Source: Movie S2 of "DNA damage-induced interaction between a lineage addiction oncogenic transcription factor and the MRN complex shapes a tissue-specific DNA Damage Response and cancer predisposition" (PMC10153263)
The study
The authors use melanoma and other human cell lines to test whether MITF, a transcription factor of the melanocyte lineage, affects how cells respond to DNA damage. NBS1, with MRE11 and RAD50, forms the MRN complex, which acts in double-strand break repair.

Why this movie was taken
It belongs to a set of three, one per MRN component. Live human U2-OS cells, which lack endogenous MITF, express GFP-tagged NBS1 (green). Left panel, 'NBS1': NBS1 with an empty vector. Right panel, 'NBS1+MITF': NBS1 co-expressed with HA-tagged MITF, which is not itself visible. Cells were pre-sensitised with Hoechst, then damaged along lines in the nucleus with a 750 nm laser on a confocal microscope. The printed clock, apparently min:s with zero at irradiation, runs from -00:18 to 05:00, about 6 s per frame. No scale is given.

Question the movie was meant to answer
How does the distribution of GFP-NBS1 in the nucleus behave over time after laser damage, and does it differ when MITF is present?

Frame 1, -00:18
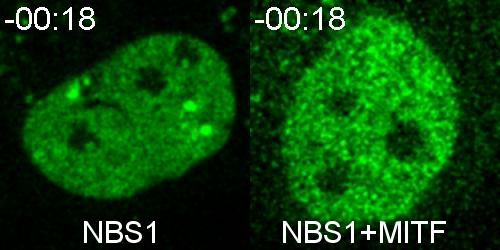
Before the laser fires, both nuclei hold GFP-NBS1 as a reserve spread through the nucleoplasm. NBS1 is the adaptor of the MRN complex: MRE11 supplies nuclease activity, RAD50 bridges DNA ends, and NBS1 helps bring the complex into the nucleus and activates the kinase ATM. From other work, MRN binds broken ends within seconds to minutes. ATM then phosphorylates H2AX, MDC1 docks there, and NBS1 binds phosphorylated MDC1 through its FHA and BRCT domains, building up on the flanking chromatin. The laser will break Hoechst-sensitised DNA along a line, so a GFP stripe would report net NBS1 recruitment, and its speed and strength can be compared with and without MITF.

In both cells NBS1 is largely excluded from the rounded nucleoli, and no stripe is present. The vector cell also concentrates NBS1 in a few bright foci. These may be spontaneous breaks or, since U2-OS cells maintain telomeres by ALT, telomere-associated PML bodies, where NBS1 is known to gather. The MITF cell shows no comparable foci, but its coarse grain and speckled background suggest a weak signal imaged at higher gain, so the speckles should not be read as repair foci, nor brightness compared directly between cells.

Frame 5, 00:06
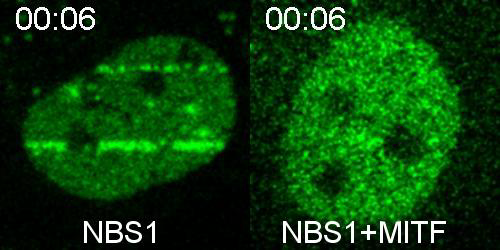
Within one sampling interval after irradiation, the vector cell gains two sharp GFP-NBS1 lines across its nucleus, having shown none through 00:00. The lines stop at the nuclear edge, and the stronger one breaks where it meets a nucleolus, where there is little NBS1 and comparatively little Hoechst-stained DNA. It breaks a second time farther along, where no nucleolus was obvious, and the other line is beaded, probably because damage or accessible chromatin is uneven. An onset this fast fits freely diffusing MRN being captured at breaks, perhaps helped by PARP1 signalling; MDC1-dependent spreading usually builds over minutes. Hoechst photoconverted to a green-emitting form can mimic recruitment at laser tracks (PMC6392149) and could add to so abrupt a signal, so continued growth of the lines would favour recruitment.

The vector cell's older foci dim at the same time, but so does the nucleoplasm around them, by about 15 to 20%. Capture of the mobile pool, bleaching or a slight focus shift could lower both, so this is not evidence that NBS1 has left the foci for the new breaks.

The MITF cell shows no definite line. A brighter patch beside its large nucleolus is no stronger than the chance variation elsewhere in that nucleus, so recruitment there is either weaker, later or hidden by noise.

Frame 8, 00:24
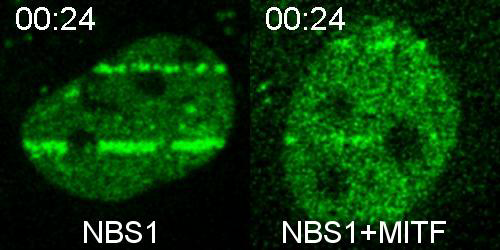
The vector cell keeps loading NBS1 onto its damaged chromatin: both lines brighten, the weaker one by about half since 00:06, and the stronger one thickens slightly, while the nucleoplasm between them dims a little. This growth after the laser has stopped supports recruitment from the mobile pool over photoconverted Hoechst alone, although bleaching could also contribute to the dimming. The thickening may mark NBS1 beginning to spread onto flanking chromatin through γH2AX and MDC1, or local chromatin loosening. The gap at the nucleolus persists, so NBS1 does not fill in there.

The MITF cell now recruits NBS1 too, but faintly. A broken line rises above the nuclear speckle from about 00:12 and is clearer at 00:24, running from the nuclear edge toward the large nucleolus; aligned patches near the far end of the nucleus mark a probable second line from 00:18. The patch beside the nucleolus at 00:06 lies on this track, so it may have been early recruitment after all. At 00:24 these lines reach about 1.5 to 1.7 times the nucleoplasm, against nearly 3 times in the vector cell. This is compatible with MITF slowing NBS1 loading or limiting its retention, but noise, expression level or damage dose could also explain it.

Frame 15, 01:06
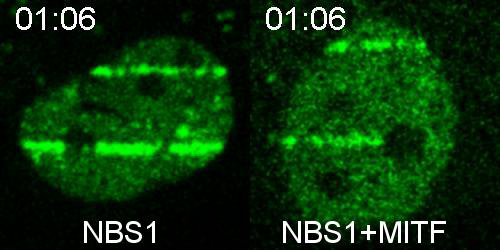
The MITF cell keeps accumulating NBS1 at its breaks, so recruitment is slower there rather than blocked. Its line toward the large nucleolus becomes more continuous and reaches the nucleolar edge, and the aligned patches at the far end sharpen into a definite second line by about 00:54. Both lines now stand at more than twice the nucleoplasm, passing half of their later signal only at about 25 to 35 s, whereas the vector cell's weaker line did so by 00:06. Its nucleoplasm dims as the lines gain contrast, consistent with mobile NBS1 being captured, though bleaching probably contributes. MITF might slow MRN loading or limit its retention on γH2AX–MDC1 chromatin, but a lower NBS1 level or damage dose would also fit.

The vector cell also keeps loading after its fast start. Its weaker line gains roughly another 15% and its beads partly merge, suggesting that NBS1 is filling in damaged chromatin. The stronger line still broadens, although its centre is clipped by the display and further gain there cannot be read. The older foci fade to near the surrounding level by about 00:42. Meanwhile a compact focus builds up from about 00:30 where a faint NBS1 spot already stood before irradiation, and is prominent by 00:54. This gradual growth in place favours NBS1 accumulating there, though a body drifting into focus is not excluded.

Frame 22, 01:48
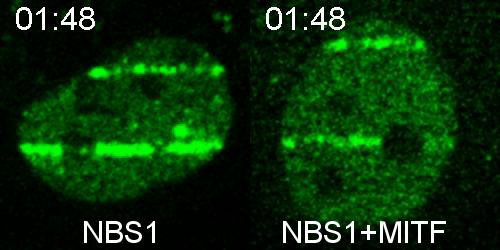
The two cells are now slowing toward a balance of NBS1 binding and release, but neither has quite stopped changing. In the MITF cell, both lines persist with uneven dense stretches and gain only slightly, to about 2.4 to 2.5 times the nucleoplasm. A faint patch of NBS1 also appears beyond the large nucleolus, on the same track, and recurs from about 01:30. The damage therefore probably crosses the nucleolus, which accumulates no visible NBS1.

In the vector cell, the stronger line broadens a little more around its clipped centre. The weaker line peaks near 01:18 and stops gaining; it looks more beaded by 01:48 and starts to dim toward one end. NBS1 may be keeping to chromatin with the most breaks or γH2AX–MDC1, though slight defocus could also separate the beads. The compact focus beside the stronger line grows by about 40% in area, so NBS1 probably keeps accumulating there, at a body whose identity remains unclear. A small NBS1 spot also starts to brighten inside the nucleolar gap, at 01:42 to 01:48.

The MITF cell's lines remain fainter against their nucleoplasm than the vector cell's, which stand at 3 times or more.

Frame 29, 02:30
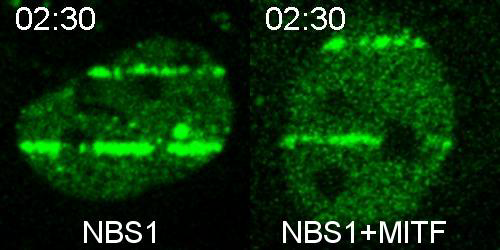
The MITF cell goes on loading NBS1 slowly while the vector cell has reached a plateau on its breaks. The MITF cell's line next to the large nucleolus rises to nearly 3 times the nucleoplasm, its dense stretch lengthens by 01:54 and stays longer, and NBS1 beyond that nucleolus strengthens on the same track from about 02:00, supporting one damage track interrupted by the nucleolus. Its far line gains little. Delayed loading, rather than a fixed low ceiling, fits this line better.

In the vector cell, the stronger line and the compact focus finish growing by about 02:00. In other work, NBS1 at damage sites exchanges with the nucleoplasm, so these steady signals probably reflect balanced binding and release rather than fixed molecules. The beads along both weaker lines keep nearly the same positions, which suggests that their binding sites sit on chromatin that moves little over this interval. The vector cell's weaker line holds overall but keeps thinning toward one end.

The small NBS1 spot inside the vector cell's nucleolar gap becomes distinctly brighter, so exclusion there is not complete. In other work, NBS1 is recruited into nucleoli after breaks by binding Treacle, and broken ribosomal DNA gathers at the nucleolar rim (PMC6949271); chromatin coming into focus would look similar. The MITF cell's lines are still fainter against their nucleoplasm than the vector cell's.

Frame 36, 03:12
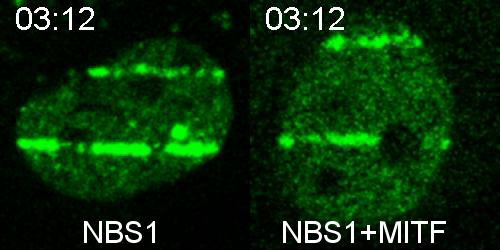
The MITF cell's line next to the large nucleolus now stands as far above its nucleoplasm as the vector cell's weaker line, both at about 3 times, because the two have moved in opposite directions. The MITF line keeps gaining NBS1, so MITF is associated here with slow loading more than with a persistently lower level. Its far line stays lower; the central beads of that line draw together from about 02:54 and its end becomes kinked, which local chromatin movement or a focus change could explain as well as further loading.

The vector cell's weaker line loses about 15% of its signal since 02:30, unevenly along its length. Slow net release of NBS1, bleaching or part of the track leaving focus are all possible; the stronger line cannot settle it, because its centre is clipped.

The damaged chromatin in the vector cell also moves. The stretch of the stronger line on the far side of the nucleolar gap shifts out of alignment with the rest by about 02:54 and stays offset, while the segments keep roughly their lengths. NBS1 therefore seems to ride on chromatin as the nucleus deforms or turns slightly. Inside the gap, the bright spot is joined by fainter NBS1 dots, so the gap is filling with discrete deposits, perhaps on perinucleolar chromatin brought into focus.

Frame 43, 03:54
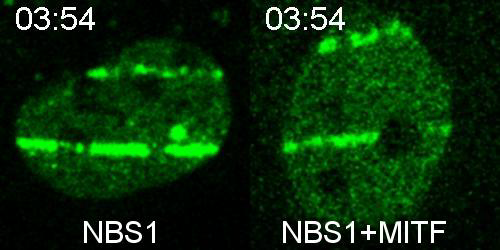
The MITF cell's nucleus turns by about 7 degrees and carries its NBS1-marked breaks with it. Both damage lines, nearly parallel to their original course through 03:18, tilt the same way, mostly between 03:18 and 03:42, and hold close to that angle at 03:54. The nucleoli shift as expected for the same turn, and the NBS1 patch beyond the large nucleolus stays in line with the near stretch, strengthening the view that this is one track interrupted by the nucleolus. Diffusing NBS1 would not keep such a pattern, so the population stays tied to chromatin even if individual molecules exchange. Cytoskeletal forces on the nuclear envelope, known to rotate nuclei in other cells, probably drive the turn.

The MITF cell's far line separates again into clusters, so the merging noted at 03:12 was probably movement or focus rather than extra NBS1 loading. Its near line holds at just over 3 times the nucleoplasm.

The vector cell keeps its stronger line, offset and compact focus, but its NBS1 distribution is not static. The weaker line fades by roughly another 10%, while the main spot in the nucleolar gap brightens until it approaches the stronger line's display level. These opposite trends cannot both come from bleaching; local exchange of NBS1 or a slow tilt of the nucleus through the focal plane would fit.

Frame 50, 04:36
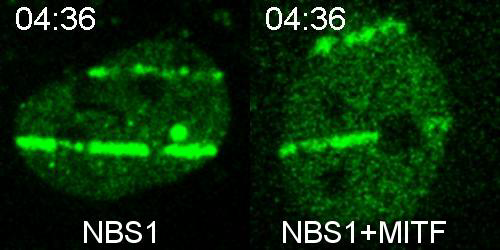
The MITF cell's nucleus rocks rather than turning steadily, again carrying its damaged chromatin with it. The near line slips back by about 2 degrees by 04:06, then tilts onward by about 4 degrees, mostly between 04:06 and 04:36; the far line also ends more tilted, and the NBS1 patch beyond the large nucleolus shifts as expected for the onward turn. Such small, stepwise rotation probably reflects intermittent cytoskeletal pulling on the nucleus. NBS1 stays confined to narrow tracks as they move, which suggests continued retention on broken or γH2AX-marked chromatin. The near line looks smoother at 04:36, but this is within its earlier fluctuation and does not establish new loading.

The vector cell keeps its stronger line, offset segment and compact focus, and the deposits in the nucleolar gap now form a nearly continuous chain of NBS1. Its weaker line is dimmer again and is now slightly lower against the nucleoplasm than the MITF cell's near line.

Nearly five minutes after damage, the MITF cell's near line has not lost NBS1, so there is no sign that MITF speeds its release. What distinguishes this cell is the slow build-up. One cell per condition cannot establish the cause.

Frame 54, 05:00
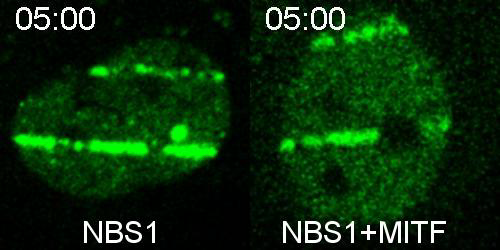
The damaged chromatin still holds NBS1 in both cells at five minutes, while each nucleus shifts only slightly. In the MITF cell the turn partly reverses: both lines lose about 3 degrees of tilt, gradually from 04:36 to 05:00, although NBS1 beyond the large nucleolus hardly moves, so the nucleus may also be deforming. A back-and-forth motion fits changing cytoskeletal forces better than steady rotation. The vector cell's two lines also tilt slightly, by about 04:48, with beads, gap deposits and compact focus carried along.

The MITF cell's near line separates again into clusters, so its smoother look at 04:36 was not lasting NBS1 loading.

Overall, the vector cell recruits NBS1 within seconds, whereas the MITF cell accumulates it over one to three minutes. The MITF cell's near line nevertheless ends at least as far above its nucleoplasm as the vector cell's weaker line, which has lost about 30% of its signal since 01:06 while the nucleoplasm beside it fell about 15%; its far line stays lower. Bleaching, defocus and net release cannot be separated in that loss. MITF could slow MRN loading onto breaks or γH2AX–MDC1 chromatin, but this pair cannot exclude differences in expression, gain or damage dose, and repair itself is not reported here.

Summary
NBS1, the MRN adaptor, waits mostly in the nucleoplasm, and broken DNA captures it. Before irradiation (-00:18), both nuclei hold diffuse GFP-NBS1 with little in nucleoli; the vector cell also has bright foci. By 00:06 the vector cell loads NBS1 onto two damage lines. The stronger one is soon clipped by the display and broadens until about 02:00; the weaker one peaks at about 01:06–01:18 and then fades by about 30% by 05:00. This fits rapid capture at breaks, with γH2AX–MDC1 probably supporting later retention, though neither partner is imaged. The MITF cell loads more slowly: its first line is detectable from about 00:12, its second is definite by about 00:54, and the first keeps gaining until about 03:12. Nucleoplasmic NBS1 dims in both cells, through capture, bleaching or both. NBS1 stays on chromatin as the nuclei shift: a vector segment becomes offset from about 02:54, and the MITF nucleus turns mostly between 03:18 and 03:42, then rocks back and forth.

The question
The movie answers partly. Its answer on distribution is clear: NBS1 moves from a diffuse pool onto damage lines within seconds and is still there at five minutes (-00:18, 00:06, 00:24, 05:00). The cells differ most in speed: the vector cell's weaker line passes half of its peak signal by 00:06, the MITF cell's lines reach half of theirs only at about 25 to 35 s (compare 00:24). They differ less in final level: by 03:12 the MITF cell's near line matches the vector cell's weaker line at about 3 times the nucleoplasm, while its far line stays lower. This is compatible with MITF slowing NBS1 loading. It does not establish that, because there is one cell per condition, the MITF cell is noisier, expression and damage dose are unknown, and clipping of the vector cell's stronger line prevents comparing its plateau. Faster release with MITF is not seen, and repair is not reported.

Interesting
First, the vector cell's original foci fade after damage, while a compact focus grows beside the strong line from about 00:30 to 02:00, where a faint spot stood before. NBS1 may be accumulating at an ALT-associated PML body, or the body may have come into focus. My confidence in the growth is good, in its cause low; z-stacks with PML and telomere markers, plus unirradiated controls, would test it.

Second, the vector cell's nucleolar gap slowly fills with discrete NBS1 dots from about 01:45, while another gap has no obvious nucleolus. In other work NBS1 enters nucleoli after breaks through Treacle (PMC6949271), but a tilt of the nucleus through the focal plane could also reveal them. The pattern is clear but its cause uncertain; imaging Treacle, ribosomal DNA and γH2AX in z-stacks on the same track would help.

Third, the MITF nucleus turns back and forth with its NBS1 tracks. I am fairly confident of the motion, but not of a link to MITF or damage. Tracking many nuclei with a histone marker, with and without irradiation, MITF or actin and microtubule inhibitors, would test this.

